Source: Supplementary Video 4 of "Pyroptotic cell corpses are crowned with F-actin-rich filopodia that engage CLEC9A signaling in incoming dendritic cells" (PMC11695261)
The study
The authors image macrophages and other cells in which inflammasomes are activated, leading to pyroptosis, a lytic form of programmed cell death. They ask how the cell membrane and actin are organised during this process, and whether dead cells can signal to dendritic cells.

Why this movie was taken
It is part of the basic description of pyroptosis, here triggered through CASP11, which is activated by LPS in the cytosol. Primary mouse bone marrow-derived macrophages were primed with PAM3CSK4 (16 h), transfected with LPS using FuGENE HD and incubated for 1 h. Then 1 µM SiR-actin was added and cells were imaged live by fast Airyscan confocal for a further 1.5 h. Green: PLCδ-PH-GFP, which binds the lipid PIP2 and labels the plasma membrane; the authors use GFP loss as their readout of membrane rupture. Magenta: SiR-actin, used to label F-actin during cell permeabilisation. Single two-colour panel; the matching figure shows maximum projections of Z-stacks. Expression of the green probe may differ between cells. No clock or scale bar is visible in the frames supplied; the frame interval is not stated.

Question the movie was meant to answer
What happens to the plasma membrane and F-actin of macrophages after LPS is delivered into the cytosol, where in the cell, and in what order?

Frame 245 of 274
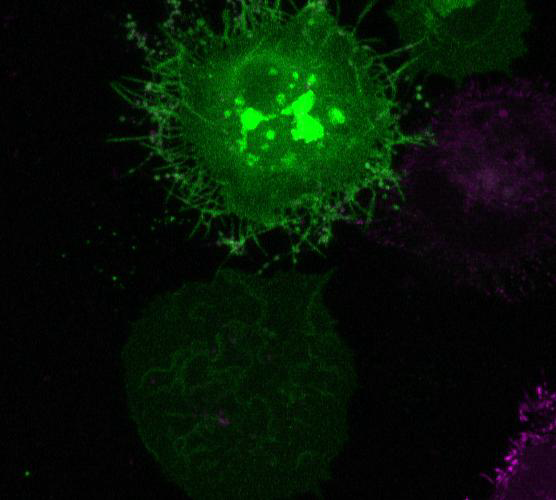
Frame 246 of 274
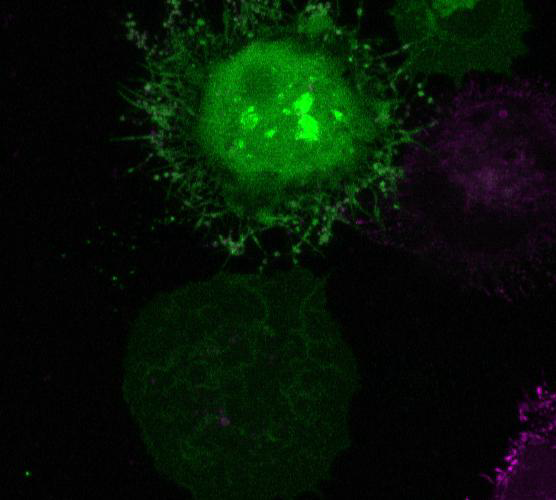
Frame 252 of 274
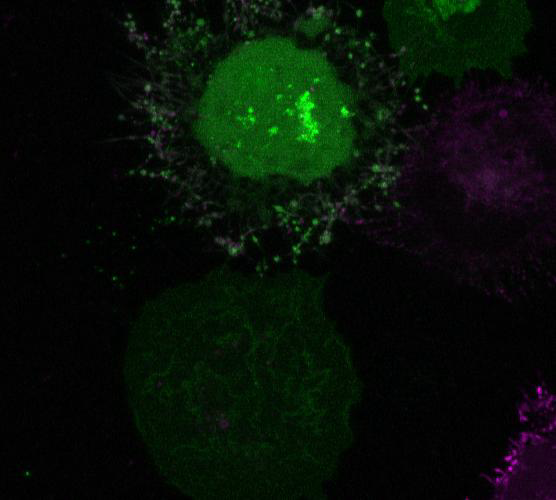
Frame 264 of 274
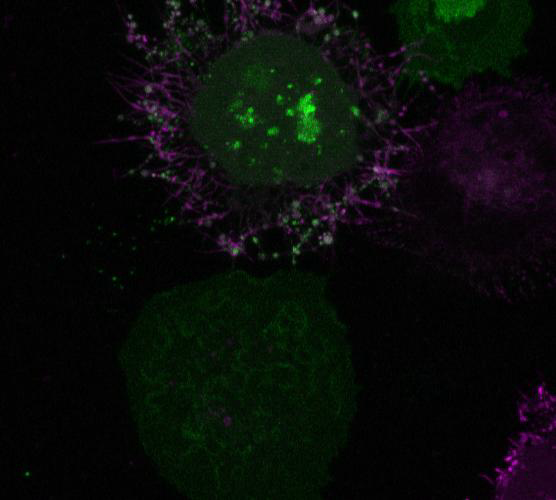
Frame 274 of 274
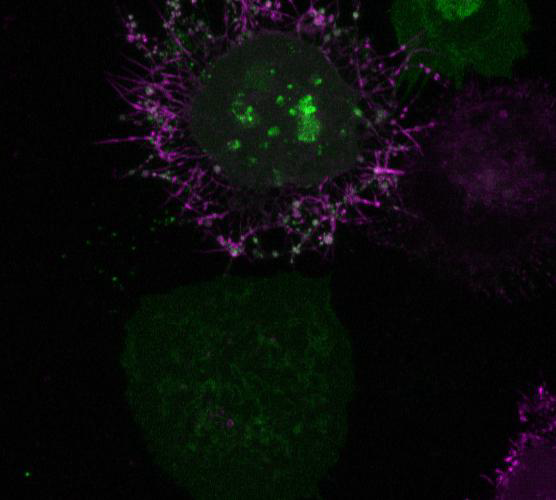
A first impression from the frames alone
F-actin survives in the corpse as a peripheral crown while the body shows almost none. Seen: SiR-actin climbs strongly along fixed straight and crossing processes at 252-274, at the positions of the earlier PIP2-rich processes. The body shows only a weak haze. Inference: bundled filaments resist disassembly and become accessible when the membrane leaks, while the cortex is dismantled or out of focus. Known: DNGR-1 on dendritic cells binds exposed F-actin, so such a crown could present ligand beyond the corpse body. That role is not shown here.

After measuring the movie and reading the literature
Dead macrophage keeps an actin-rich fringe
When one macrophage in this movie bursts, an actin dye lights up a fringe of thin processes more strongly than the shrunken body, which is the source paper's own main point; the pale body is not a rule, since other corpses show the reverse.

The claim that corpses keep a peripheral crown while the body holds almost no F-actin does not hold as a rule here. Of three corpses measured, only the bright cell of this movie has a fringe brighter than its body. The right-hand corpse in the same field (core 25.9, fringe 9.1) and the nigericin corpse of Video 3 (core 17.3, outer fringe 7.6) show the reverse. In Video 6 corpses vary and in Video 9 the body is strongly labelled.

For the one bright cell, the core observation is real. It grows thin PIP2-rich processes and collapses at frames 245-246. SiR-actin then rises along a fibrous fringe from about 6 to 27 while the smooth body haze rises from about 5 to 16. Green falls meanwhile, so bleed-through is not the cause, and a live neighbour stays dark. Even here the body holds 27% of the summed signal, the mean ratio is only 1.7, and neither had reached a plateau. The fringe is not a frozen copy of the earlier outgrowths: its match with green texture is 0.17 at frame 226, 0.50 at 244 and about 0.6 from 246.

I tested two of my own readings. Slow dye entry into the body is unlikely, since the body reached half of its rise before the fringe (256 against 260). The share of fringe signal inside the old outline merely matches its area and shifts with the outline (16-59%), so I withdraw it as evidence for a distinct store.

The best explanation is that filopodial actin built before rupture survives and becomes reachable by dye (about 0.85). What is seen is the order of events and the label; that bundling protects the fringe is untested. Loss of cortex as the reason for the pale body is the paper's reading, and only about even for this cell.

The source paper reports all of this in its title, in its text on this movie and in Fig. 1b, which shows this cell. Phalloidin shows fringes lasting to 24 h, with both empty and strongly stained bodies. The DNGR-1 role was tested: SYK phosphorylation in dendritic cells needs CLEC9A and is lost with calcium chelation or without NINJ1. The assay images show signal in the receptor-bearing cells, not receptor bound along the fringe, and chelation is not specific to filopodia, so which part of the corpse supplies the ligand remains indirect. The nearest other paper opened, PMC6057488, shows DNGR-1 binding to corpse F-actin without a crown. Little is left as new.

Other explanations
1. Dye access (thin fringe fills before the thick body): about 0.15, lowered. Against: the body reached half of its final rise first (frame 256, fringe 260; 25% at 249 and 254). For: no plateau in either, so the final contrast is unknown.
2. Focus or projection of a domed body: about 0.15. Against: the matching figure is a Z maximum projection and body vesicles stay visible in green. Not tested: no single planes supplied.
3. Retraction fibres or substrate-attached remnants form part of the fringe: about 0.3 as a contributor, lowered. For: fibrous label inside the old outline; pattern set only in the last frames before collapse. Against: the inside share matches its area share and depends on the outline; processes grow outward before collapse; the paper finds Myosin-X at the tips. Identity untested here.
4. Crosstalk or compression: under 0.05 for the late crown, where green falls from 49 to 16 while magenta rises from about 6 to 27. It does explain most early magenta and the speckle on body vesicles.
5. Cell-to-cell difference in how much body actin or dye binding remains: about 0.6 as the reason the contrast varies. For: three measured corpses differ. Cause untested.

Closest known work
PMC11695261 (source, opened): same cell, same observation, same interpretation, and the CLEC9A (DNGR-1) role tested; left as new is only the ratio and its variability. PMC6057488 (opened): DNGR-1 binds F-actin exposed on corpses, more strongly with myosin II; no pyroptotic crown in the passages read. PMC7018937, PMC8320529 (openings only): DNGR-1 recognition of exposed F-actin. PMC10611922 (word search only): organelles stay in pyroptotic corpses; no match for actin, filopodia or cytoskeleton.

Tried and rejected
Duplicate frames: none; red/blue maximum 238. Crosstalk as the cause of the late crown: rejected. Chance match of patterns: rejected by shifted controls. Slower dye filling of the body: body half-rise came first. My own 'two fifths of the crown lies inside the old outline' as a finding: withdrawn, since it matches the area share and moves from 16% to 59% with the outline. Processes fixed from frame 235: rejected. Empty body as a general rule: rejected.

